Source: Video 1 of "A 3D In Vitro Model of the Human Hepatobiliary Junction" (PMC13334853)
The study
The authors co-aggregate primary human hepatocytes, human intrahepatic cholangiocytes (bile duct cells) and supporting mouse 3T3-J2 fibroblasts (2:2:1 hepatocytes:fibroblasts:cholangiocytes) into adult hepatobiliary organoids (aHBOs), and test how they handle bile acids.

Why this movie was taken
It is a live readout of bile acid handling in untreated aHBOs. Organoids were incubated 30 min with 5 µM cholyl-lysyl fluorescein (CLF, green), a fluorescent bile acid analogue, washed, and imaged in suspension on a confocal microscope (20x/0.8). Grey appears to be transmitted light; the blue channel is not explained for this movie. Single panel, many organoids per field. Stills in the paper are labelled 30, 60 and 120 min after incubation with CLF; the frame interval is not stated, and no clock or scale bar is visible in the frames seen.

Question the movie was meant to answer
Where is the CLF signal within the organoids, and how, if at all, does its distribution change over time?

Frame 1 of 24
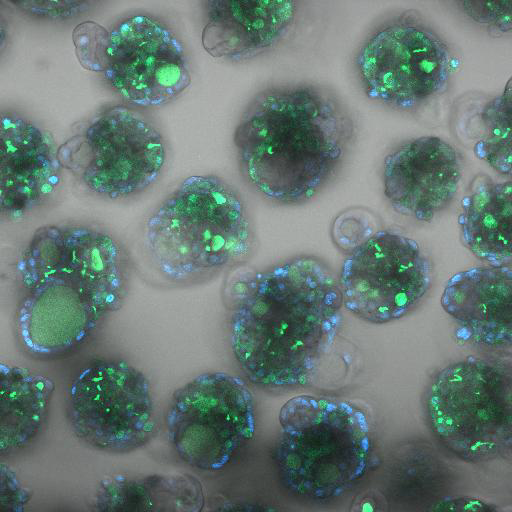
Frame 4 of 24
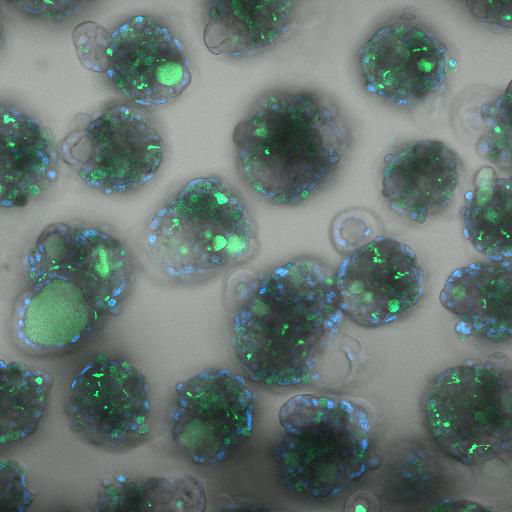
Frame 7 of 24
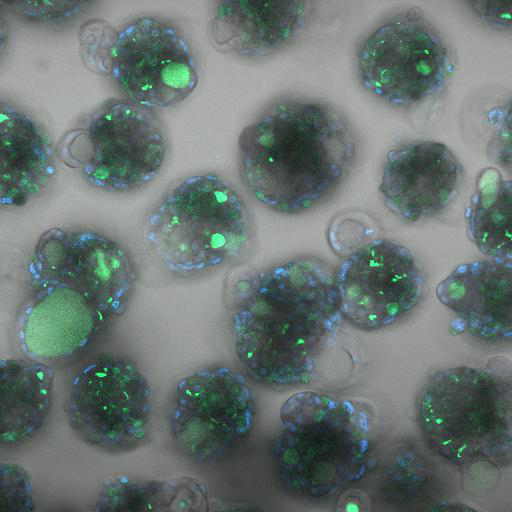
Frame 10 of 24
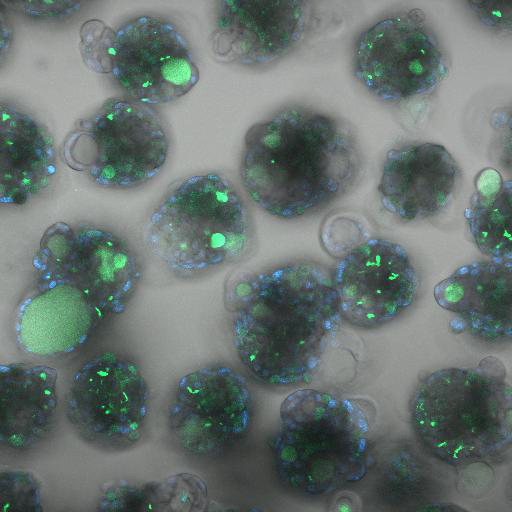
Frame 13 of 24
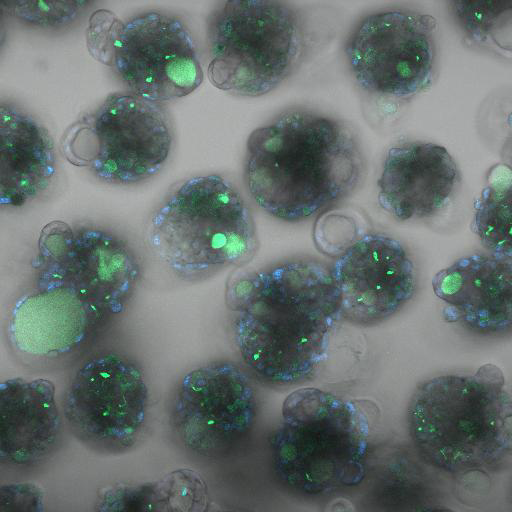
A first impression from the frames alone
The largest lumen holds its CLF, then loses it steadily without collapsing, while other cavities in the same field keep theirs. Seen: the lumen stays evenly bright to about frame 10, then pales at every later sampled step to roughly a quarter of its peak. Its outline stays similar until about frame 19. The touching pair stays bright to the end and the edge cavity pales much less. Inference: uniform bleaching cannot produce such different rates, and dilution cannot explain loss without growth. The delayed start suggests early input balanced loss until the hepatocyte supply ran out, or that the wall became leakier. Slow escape through a stretched lining or uptake by lining cells could both do this. Caution: light path and focal depth differ between cavities, and no lineage marker is present.

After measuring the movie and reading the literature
Largest bile cavity fades while staying inflated
In one mini-liver the biggest bile-collecting cavity swells while staying bright for ten frames, then loses about three quarters of its fluorescent bile-acid signal without collapsing; of eight measurable cavities only one other faded as strongly, and the cause is untested.

What caused the fade cannot be tested here: the movie has no depth series, bleaching control, pH readout, leak tracer or lineage stain. What can be tested is whether the largest cavity really loses signal while others do not.

The organoids take up CLF, a fluorescent bile acid analogue, into hepatocytes, which pass it through canaliculi into ductule-like cavities. The largest cavity holds its brightness for ten frames while its section grows about 31%, so CLF was probably still arriving. It then falls from 59 to 13 units, a 78% loss, at an accelerating rate and without collapsing.

It is not alone, and the others do not simply keep theirs. Of eight measurable cavities, two lose more than 75% and six lose 17-48%. The second strong fader starts at frame 4 with no plateau, so the hold-then-lose course is one of eight. The brighter member of the touching pair is clipped in the display and proves nothing.

The best control is a small lumen in the same organoid. The big lumen is brighter at frame 12, equal at frame 20 and dimmer in all three later frames sampled. Shared display scaling or equal bleaching without refill cannot reverse that order. Fade rate also does not follow local nuclear-stain fade across the eight cavities, though that test is weak.

Other measurements count against a purely biological reading. Both dyes fade across all 16 regions measured. Nuclei lining the big lumen dim faster than those of the organoid body, and stain near it is among the faster faders. Its largest single drop, at frame 20, coincides with a shift in position. The edge broadens at frame 23. No CLF appears in the medium outside, although dilution would hide it. Bleaching with unequal refill, a focus change and a pH fall all remain open.

I favour net loss of CLF from this lumen once supply wanes, at about 45%; leak and uptake cannot be told apart. A small arc in its wall appears at frame 11 as the fade begins, but that is a single coincidence.

The source paper's Fig 3H, with 24 points matching the 24 frames, already plots a mean rise, a later fall and widening error bars for three connected structures. The text discusses only accumulation. Three related papers report CLF accumulation, and I found no later loss in the passages I read. What is left as new is the lumen-by-lumen spread and one inflated lumen that fades, with its cause unproven.

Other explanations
1. Photobleaching with unequal refill (about 25%). For: field-wide fading of both dyes. Against: the plateau, then acceleration; slower cavities would need roughly 10% refill per frame late on, when canalicular green is low. Not excluded, because refill is unmeasured. The first reader's claim that uniform bleaching cannot give different rates is too strong.
2. Focus change, rotation or scattering (about 20%). For: falling sharpness, lining nuclei fading, shape and position shifts, including one at f20 that coincides with the largest single drop. Against: section area and edge mostly persist, and the small lumen of the same organoid loses only 17%. For the upper-central cavity, in a dark organoid, this rival is stronger.
3. pH-dependent dimming of fluorescein (about 10%). General knowledge only; untested here.
4. Dilution by swelling: unlikely for the big lumen in section, though growth in depth is unmeasured. Plausible for the right-edge cavity (468 to 697 px).
5. Display scaling or black level: rejected by the order reversal; a screen-type blend would leave the fade (114 to 24).

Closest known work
Nearest: PMC13334853 (source, opened), Fig 3H. Same assay and probably the same movie; the mean rise and fall with widening SD is plotted. Left as new: the lumen-by-lumen breakdown (2 of 8 fading strongly, 6 of 8 modestly) and the fade without collapse in one lumen.
PMC8185093 (mouse hepatobiliary tubular organoids; passages opened): CLF in canaliculi at 30 min, in biliary tissue at 6 h. Same transport; late loss not described in those passages.
PMC12350178 (mouse assembloids; passages opened): live CLF transport into duct lumens; late loss not found in those passages.
PMC10475568 (human progenitor-derived ducts; passages opened): CLF accumulates in the lumen; late loss not found in those passages.
PMC10935784 (chlorpromazine-injured cholangiocyte organoids; abstract opening only) and PMC8926245 (bile acid injury of ducts and raised permeability; abstract opening only): leads for a leaky wall, not opened.

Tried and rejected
The touching-pair comparison was rejected because one member is clipped and the automated track jumped from one member to the other at f10. Several automated tracks lost their cavity and were replaced by hand-placed positions, then jittered. Link between CLF fade and local nuclear-stain fade: none found, but n = 8 and weak power. CLF in the medium outside the wall: none beyond edge blur, with early outer sectors contaminated by a neighbouring organoid. Display blending or black level: rejected. Area^1.5 x brightness (up 1.6-fold, then down 80%) assumes a round shape and is only a rough proxy. Half-maximum areas that merged with neighbouring signal were not used.

